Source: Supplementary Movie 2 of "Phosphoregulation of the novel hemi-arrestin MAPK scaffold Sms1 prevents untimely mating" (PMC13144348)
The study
The authors study Sms1, a protein of the pheromone-MAPK signalling pathway, in the fission yeast Schizosaccharomyces pombe, and test what its phosphorylation does at different stages of mating. In mating, two partner cells pair and fuse into one cell, the zygote.

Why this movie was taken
It compares normal and mutant Sms1 in mating cells. Both forms are tagged with sfGFP at the endogenous locus, in homothallic (h90) strains, in which cells of one strain can mate with each other. Left panel: Sms1-sfGFP (wild type). Right panel: Sms1-22A-sfGFP, in which 22 serines and threonines followed by proline are changed to alanine, so they cannot be phosphorylated. Grey-scale fluorescence; brighter means more tagged Sms1. Display contrast may differ between panels, so compare brightness with care. The printed clock runs from 00:00 to 02:20 h:min over 29 frames, about 5 min apart. No scale bar.

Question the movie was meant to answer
Where is Sms1 over time in mating cells, how do the cells behave, and does either differ between the wild-type and 22A forms?

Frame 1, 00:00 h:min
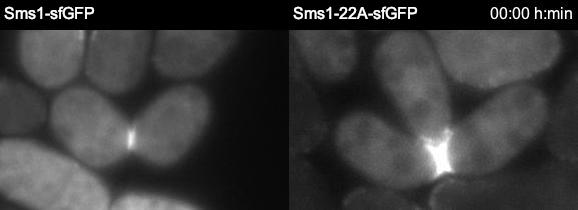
Starved fission yeast of opposite mating types, P and M, exchange pheromones that activate Ras1 and a MAPK cascade (Byr2, Byr1, Spk1). Each partner then directs growth and secretion toward the other, digests the wall between them at an actin-based fusion focus, and merges into a zygote. In other work, zygotes quickly block further mating, so that a third cell does not fuse. Sms1 acts in this cascade, and serine/threonine-proline sites are typical MAPK targets, so phosphorylation may feed back on where Sms1 sits or how long it signals. The 22A form tests what happens without it.

The wild-type pair is already engaged tip to tip, with Sms1 concentrated in a thin band at the contact and only a weak, diffuse pool in the cytoplasm. The narrow neck suggests a pair before or near fusion, though without a marker of cytoplasmic mixing I cannot tell which.

In the mutant, three cells converge, and Sms1-22A fills a broad, branched zone where they meet, with arms reaching the third cell's tip. Localization to the mating site therefore does not require these phosphosites. The wider zone may reflect excess accumulation or simply three adjoining membranes; whether any of these cells have fused is still unclear.

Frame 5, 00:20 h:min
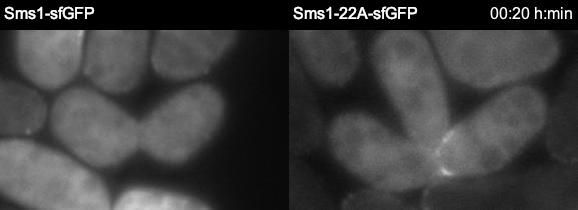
Both mating sites are losing their Sms1, most likely because the partners are fusing and the engaged membrane that held the signalling machinery is opening. In the wild-type pair the band thins within 5 min and is essentially gone by 10 to 15 min, leaving a neck with an even cytoplasmic pool across it. Bleaching is unlikely, since the cytoplasmic pool does not dim. This fits fusion near 5 to 10 min, but Sms1 release before fusion would look similar.

Sms1-22A stays dense for about 5 min, halves by 15 min to a patchy, bent line around one cell's tip, and by 20 min has fallen to roughly a tenth. Its remnants flank a gap on the border between the two cells on either side of the third, so these two are probably the pair that is fusing. The cytoplasmic pool of the initially dimmer one has also risen, from mixing or from Sms1-22A released at the contact. The third cell keeps a faint line of Sms1-22A against one partner but has no visible edge against the other, so a second fusion there cannot be excluded. Clearance evidently does not strictly require the 22 phosphosites. The later loss may only reflect a different starting stage, because the panels are not aligned to fusion.

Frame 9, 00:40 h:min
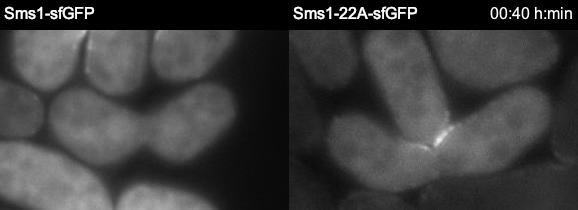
The mutant's mating machinery reassembles within minutes of clearing, now against the third cell. Sms1-22A falls to a faint patch at 25 min, reappears as a spot at 30, and by 35 lengthens into a bright line where the third cell meets one of its two neighbours, with a faint second arm on the other that sharpens by 40. Those two neighbours now run together beneath the third cell with no border between them, so they are the probable zygote and the third cell is still separate. A thin dark gap has begun to part the second arm from the third cell, which places that arm on the zygote's own surface. The owner of the brighter line cannot be resolved, since the membranes touch there. Renewed recruitment suggests persisting or restarted pheromone signalling, perhaps a zygote trying to mate again, although the third cell could supply part of the signal.

The wild-type neck is wider than at the start and stays free of Sms1, though it has hardly widened since 20 min, supporting fusion with remodelling still at an early stage. This zygote has no third cell pressed against its neck, so the comparison does not yet isolate the effect of the phosphosites.

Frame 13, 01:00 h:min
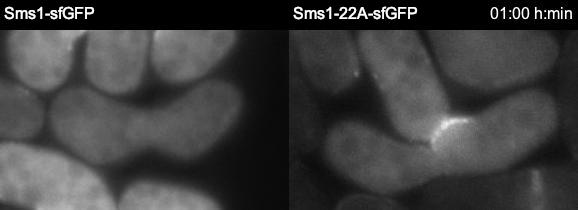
The mutant zygote appears to be polarizing again, building a mating-type growth zone on its own cortex after fusion. Sms1-22A fades from one lobe's surface by 45 min and concentrates at the other lobe's contact with the third cell, where it is strongest at 50 to 55 min. It then spreads into a thinner, dimmer arc by 60 min, with a little over half the signal. The arc follows an outward bulge of the zygote and runs past the third cell onto free zygote surface, so most of the signal now looks like zygote membrane. Growth toward the third cell's pheromone is likely, with signalling not properly shut down, but I see no opening between them. The dimming could mean the patch is dispersing or moving.

The wild-type zygote now widens its neck and forms no new patch. At 45 to 50 min a rounder, slightly brighter area lies on each side of the neck, and by 55 min only one is clear. These may be the two nuclei coming together, though nothing marks nuclei here. Its cytoplasmic pool begins to dim while neighbouring cells stay bright or brighten, suggesting Sms1 loss or dilution rather than bleaching. Without a comparable third cell at its neck, the contrast remains suggestive.

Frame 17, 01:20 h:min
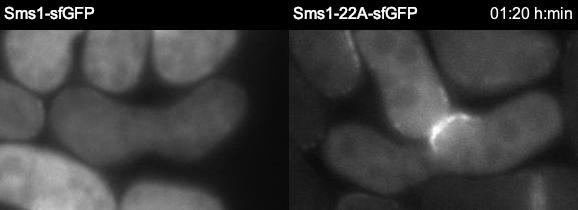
The mutant zygote keeps rebuilding its mating zone against the third cell instead of shutting it down. Sms1-22A first gathers at the end of the arc deepest in the contact by 65 min. It then builds into a thick, intense crescent at 70 to 75 min and thins again by 80 min. The fading at 60 min was therefore not lasting dispersal. The zone probably reflects continuing pheromone-Ras1-MAPK signalling with repeated gain and loss of cortical Sms1, although focus drift could exaggerate the swings.

The zygote's rounded bulge stays pressed into the third cell's flank, consistent with growth toward it. The arc remains unbroken, so there is no sign of fusion with that cell. Faint Sms1-22A spots on the third cell's side suggest that it is responding too, so it may contribute to the crescent. A separate line of Sms1-22A has formed on another neighbour's flank where it faces the third cell; a dark gap divides the two, so this line belongs to the neighbour and suggests that pheromone reaches cells around the zygote as well. The zygote's far lobe is now dimmer than the lobe carrying the crescent, although no border crosses the neck; uneven focus or incomplete mixing could explain that.

The wild-type zygote still forms no patch, supporting lasting Sms1 clearance after fusion, though it lacks an equivalent partner at its neck.

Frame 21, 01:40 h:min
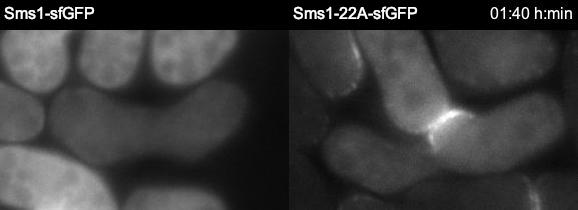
The mutant zygote and the third cell now look like a mating pair engaged from both sides. Sms1-22A thickens into an intense crescent by 01:25. By 01:30 to 01:35 the signal straightens along the contact and sends short spurs onto the third cell's flank beyond it, while the longer arms still follow the zygote. The third cell is therefore probably recruiting Sms1-22A too, so the zone is less purely zygote membrane than I suggested at 01:00. The zygote's bulge flattens where the two meet, perhaps because the third cell is now pushing back or their walls are adhering more closely.

The band thins and dims by 01:40 but stays continuous, with no gap or opening. This could be another fluctuation or the start of clearance before fusion; the frames do not decide. Sustained pheromone signalling in the zygote remains the likeliest driver.

The wild-type zygote still builds no cortical patch, and its cytoplasmic pool stays low beside brighter neighbours.

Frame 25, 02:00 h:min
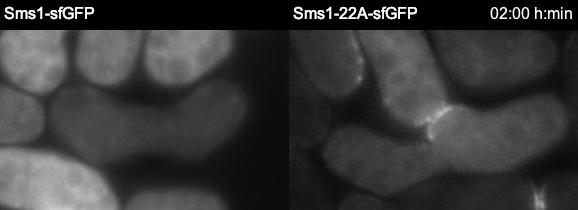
The mutant zygote loses most of its Sms1-22A zone against the third cell without visibly fusing, continuing the decline that began after 01:30. At 01:45 the remaining Sms1-22A condenses into a short, dense plaque at the contact, but this is a redistribution rather than a rebuild, because the total there keeps falling. The plaque breaks into patches by 01:50 and fades to a thin line by 02:00, with roughly a tenth of the 01:30 signal left. Bleaching is unlikely to explain this, because a mating-type contact between other mutant cells nearby brightens through 01:55 and is still bright at 02:00.

The arm along the zygote's free surface nearly disappears, while the central line and a short inner arm remain. Faint spots now extend along the third cell's tip, strengthening the case that it responds too. Probably the signalling zone is narrowing to the contact, or weakening before another rebuild. The border stays unbroken, so this loss cannot yet be read as post-fusion clearance.

The wild-type zygote keeps its open neck and low cytoplasmic pool, with no sustained patch.

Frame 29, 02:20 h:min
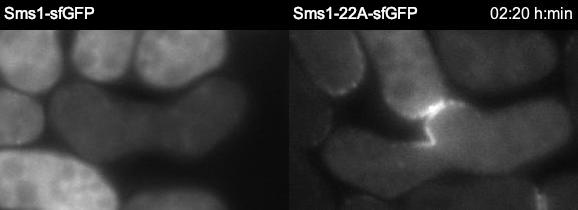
The mutant zygote and the third cell are rebuilding their mating zone together, so the loss at 02:00 was not shutdown. Sms1-22A returns to the contact as a bar by 02:05 and keeps accumulating to about half its 01:30 level by 02:15 to 02:20. By 02:10 to 02:15 it spreads along the third cell's rounded tip, away from the shared border, so that cell is clearly recruiting it too. The zygote's own membrane is also marked: the arm on its free surface returns, and the inner arm reaches the crook of the old neck and the edge of the other lobe by 02:10. By 02:20 this is a continuous line where no third cell touches. This broad recruitment probably reflects renewed pheromone-Ras1-MAPK signalling in both partners, with poor confinement to one focus.

The border stays unbroken, so re-mating is attempted but not completed here. The wild-type zygote ends with an open neck, a low cytoplasmic pool and no patch. Together this suggests that phosphorylation helps keep Sms1 off the zygote cortex after fusion, though one pair per strain and no equivalent wild-type third partner leave that unproven.

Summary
Starved P and M partners exchange pheromones that activate Ras1 and a MAPK cascade, then grow together, fuse, and normally stop mating. Both Sms1 forms start concentrated where partners meet (00:00). Wild-type Sms1 leaves the contact by about 00:10 to 00:15, most likely around fusion. The neck widens mainly after 00:40, the cytoplasmic pool falls to about half, and no sustained patch returns through 02:20.

In the mutant, Sms1-22A starts dense at a three-cell junction and is nearly gone by 00:20 to 00:25, as two cells probably fuse. It returns from 00:30, and from about 00:45 to 01:00 an arc follows the zygote's own bulging membrane toward the third cell. The zone is strongest near 00:50, 01:10 to 01:15 and 01:25 to 01:30, then declines to about a tenth by 02:00 and rebuilds to about half by 02:20. The third cell probably recruits Sms1-22A as well. The zygote thus seems to keep signalling and attempt re-mating, but the border stays unbroken and no second fusion is visible.

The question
The movie answers partly. Both forms localize to mating contacts (00:00) and leave them around probable fusion (by 00:20), so neither step strictly requires the 22 phosphosites. The difference comes afterward: the wild-type zygote stays free of sustained cortical Sms1, whereas the mutant zygote carries Sms1-22A on its cortex and bulges toward a third cell (00:40, 01:20, 01:40, 02:20). In other work, zygotes lacking Mei2 likewise keep polarity patches after fusion and grow mating projections from the neck region (PMC7815208). The suggestion here is that phosphorylation helps keep Sms1 off the zygote cortex and limits re-mating. The effect need not be specific to zygotes: in the paper's companion movie of single, unpaired cells, Sms1-22A already forms larger, longer-lasting cortical patches than wild type. One example per strain, no fusion marker, and no third cell at the wild-type neck leave this unproven. Contrast may differ and the mutant contact is saturated, so initial signals cannot be compared quantitatively.

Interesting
The mutant zone gains and loses Sms1-22A repeatedly: two intervals of about 15 to 25 min between peaks, then a 30 min decline and a rebuild. Delayed feedback or patch turnover could cause this. I am fairly sure of the deep loss at 02:00, because a nearby mating contact stayed bright, but there is no regular rhythm, and focus may add to the smaller swings. Z-stacks alongside active-Ras1 and MAPK reporters would test it.

The wild-type zygote's cytoplasmic Sms1 falls to about half while its neighbours brighten (01:00 to 02:20). I am sure of the dimming. It could mean degradation, reduced synthesis or dilution by growth. It may not be special to wild type, because the mutant zygote's pool also falls, though at least one unmated neighbour dims there too. Total fluorescence per zygote, an inert cytoplasmic protein, and proteasome inhibition would help separate these.

Sms1-22A extends into the crook of the old neck, where no third cell touches (from 02:10). The zygote may confine its polarity poorly, or respond to pheromone from itself or its neighbours; another neighbour also carries a cortical line of Sms1-22A (from about 01:10). The location is clear, the cause speculative. Imaging isolated 22A zygotes with Cdc42-GTP and formin Fus1 markers, with and without pheromone receptors or added pheromone, would distinguish these.

